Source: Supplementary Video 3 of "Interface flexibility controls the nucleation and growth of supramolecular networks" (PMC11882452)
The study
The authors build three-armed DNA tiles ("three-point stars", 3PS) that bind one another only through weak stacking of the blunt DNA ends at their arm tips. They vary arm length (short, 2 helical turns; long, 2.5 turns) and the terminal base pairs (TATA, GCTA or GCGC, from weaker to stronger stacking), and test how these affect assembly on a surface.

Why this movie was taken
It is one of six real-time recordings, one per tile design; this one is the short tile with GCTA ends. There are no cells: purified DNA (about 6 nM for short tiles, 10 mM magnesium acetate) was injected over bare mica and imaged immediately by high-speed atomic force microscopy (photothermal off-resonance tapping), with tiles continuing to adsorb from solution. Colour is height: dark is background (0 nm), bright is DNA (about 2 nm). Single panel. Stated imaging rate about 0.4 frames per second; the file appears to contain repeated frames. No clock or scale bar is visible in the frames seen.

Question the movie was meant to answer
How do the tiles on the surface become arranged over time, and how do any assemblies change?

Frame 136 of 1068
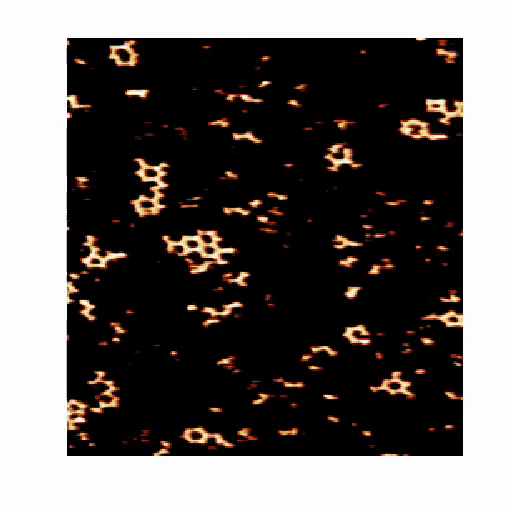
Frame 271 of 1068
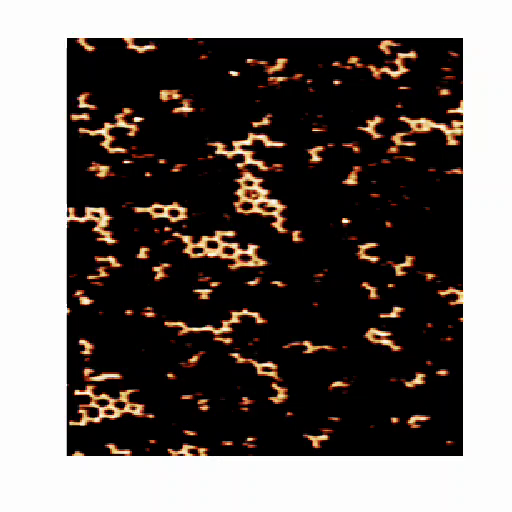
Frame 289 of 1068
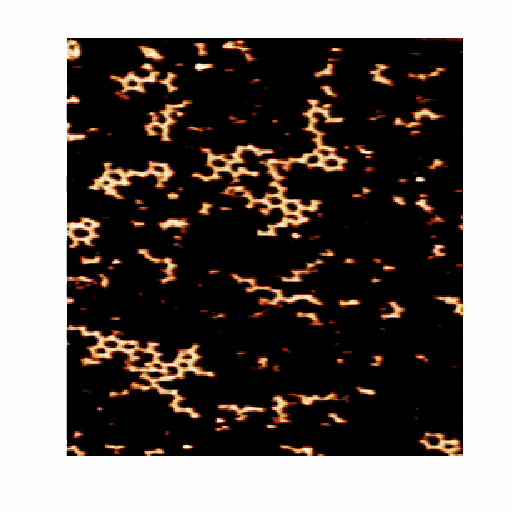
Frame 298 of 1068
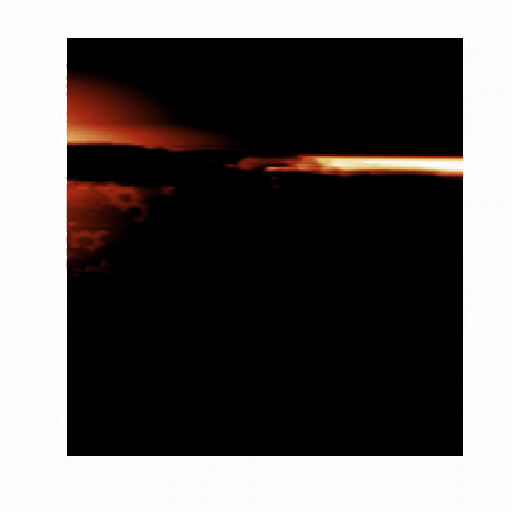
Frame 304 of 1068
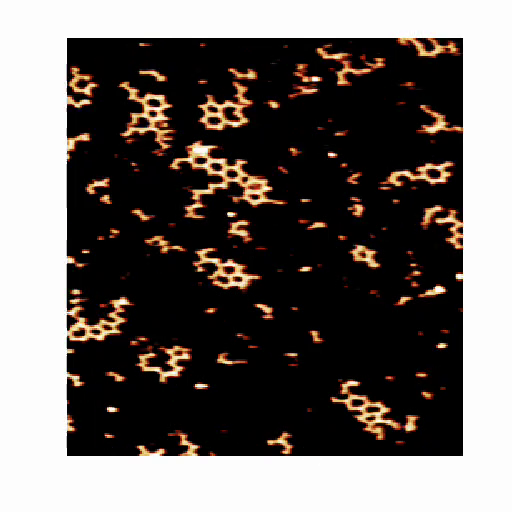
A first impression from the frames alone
Two closed-ring sizes persist in much the same mix while the honeycomb grows, so repeated repair does not purge the smaller rings. The frames show smaller and larger pores side by side from the first small islands to the end, including in the dense lower patch late on. Earlier measurement put the enclosed areas about 1.6-fold apart, close to the 1.5 expected for five- and six-membered rings, with smaller rings at more than two in five of ordinary rings early and late. If reversible stacking were correcting errors toward a hexagonal lattice, the smaller class should decline. Three-point-star tiles are known to close five-membered faces in solution polyhedra when arm geometry gives all tiles the same bend. I infer that short arms of whole turns may keep such a bend, so small rings on mica could be a near-equilibrium product of flattened curvature rather than uncorrected mistakes. Kinetic trapping and soft arms are alternatives.

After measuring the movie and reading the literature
DNA honeycomb keeps its mix of ring sizes
As a DNA honeycomb grows on mica, five-sided rings stay about as common as six-sided ones while seven-sided rings appear beside them; the paper already states that the mix does not change, and 26 of 28 tracked rings inside islands kept the same size class.

The first reader saw small and large pores coexist in a steady ratio as a DNA honeycomb grew, and proposed that short arms carry a bend that favours small rings.

What could not be tested comes first: tile bend itself, exchange faster than the scan, and vertex number in most rim rings. The cause of the steady ratio therefore stays inferred.

The pores are real size classes. Areas cluster near 111, 167 and 238 px2, in the proportions of pentagons, hexagons and heptagons. In enclosed rings the commonest vertex counts agree (5 in 30 of 57, 6 in 33 of 65, 7 in 10 of 19), the rest being mostly undercounts. Scan distortion exists but the classes occur in all parts of the field.

Fives stay close to half of fives and sixes in all six time windows (0.44 to 0.52), and after correcting scan scale. Sevens, however, rise from 1% to 15%. Fives touch sevens more than chance in 16 of 17 frames, and still do when only rings of stable class are used. A constant bias in drawing shared walls is not excluded.

Repair inside islands looks rare. Of 28 well-embedded rings followed through the late movie, 26 ended in the class they began in. This favours rings that remain detectable; about a quarter of embedded fives are not re-found after 64 kept frames. Rim rings are lost much faster. So slow exchange in interiors is likely, but balanced exchange at rims stays open.

The bend idea is not supported. Long tiles have more pentagons than short ones with all three kinds of end, and the long-rigid tile has about 0.37. The authors' flat particle model without curvature also makes many pentagons when binding angles are loose, though it makes too few heptagons. Because those simulations were converged, pentagons need not be trapped mistakes either.

The main finding is in the source paper, which says fractions do not change despite reshuffling and shows a constant mix for this tile at one, two and four days. Its five share, about 0.33-0.36, is below my 0.5; methods differ, so this is only a lead.

Of four other movies, all show mixed rings but only short GCGC clearly repeats the flat ratio; short TATA goes the other way, and the long tiles are too sparse. A colloidal honeycomb already shows early pentagons and five-seven rows. What is left is persistence of individual embedded rings in one movie.

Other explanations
1. Flattened built-in curvature of short arms (first reader), about 0.05. For: three-point stars can close five-membered faces in solution (established knowledge, not checked in print here). Against: pentagons are more common in long tiles than short for all three ends; long-rigid tiles have about 0.37; flat simulations give pentagons. No direct test of tile bend was possible.

2. Balanced exchange between ring types at equilibrium, about 0.35 as the reason for the flat mix. For: authors' statement of reshuffling at constant fractions; flat 1-4 day distributions; forward and reverse class switches nearly equal. Against: switch counts hardly rise with lag (five to six 276 at lag 1, 275 at lag 8), as labelling error would give; only 2 of 28 tracked embedded rings changed class. Rim rings do turn over, so exchange at rims is open.

3. Six-rings distorted by scanning, about 0.03. Against; pairing survives restriction to stable-class rings.

4. Pairing made by misplaced shared walls, about 0.1. A wall error shrinks one ring and swells its neighbour. Random error is weakened by the stable-class test; constant bias is not excluded.

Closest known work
PMC11882452 (source; opened): same tile, same mixed rings, same claim of constant fractions. Left over: persistence of individual embedded rings and five-seven contacts.
PMC10024684 (passages opened): colloidal honeycomb from pseudo-trivalent particles; early pentagons kinetically favoured, later heptagons, five-seven rows at grain boundaries. The five-seven logic is therefore known; it differs in that hexagons replace pentagons as attraction is raised.
PMC8363152 (title and abstract opening only): elastic curvature in clathrin lattices; not used as evidence.

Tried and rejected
Skeleton vertex counts on all rings undercount rims, so area classes were used. Fixed area cut-offs are biased by scan position; repeated with local scale, 5:6 result unchanged, though the scale fit is poor in some strips of the other movies. The first pairing test treated correlated frames as independent; repeated per frame with corrected classes and stable rings. The first tracking run lacked a chance control; offset controls added. Not possible: vertex counts on most rim rings, a direct bend test, exchange faster than the scan. Searches found no open paper testing the curvature idea.

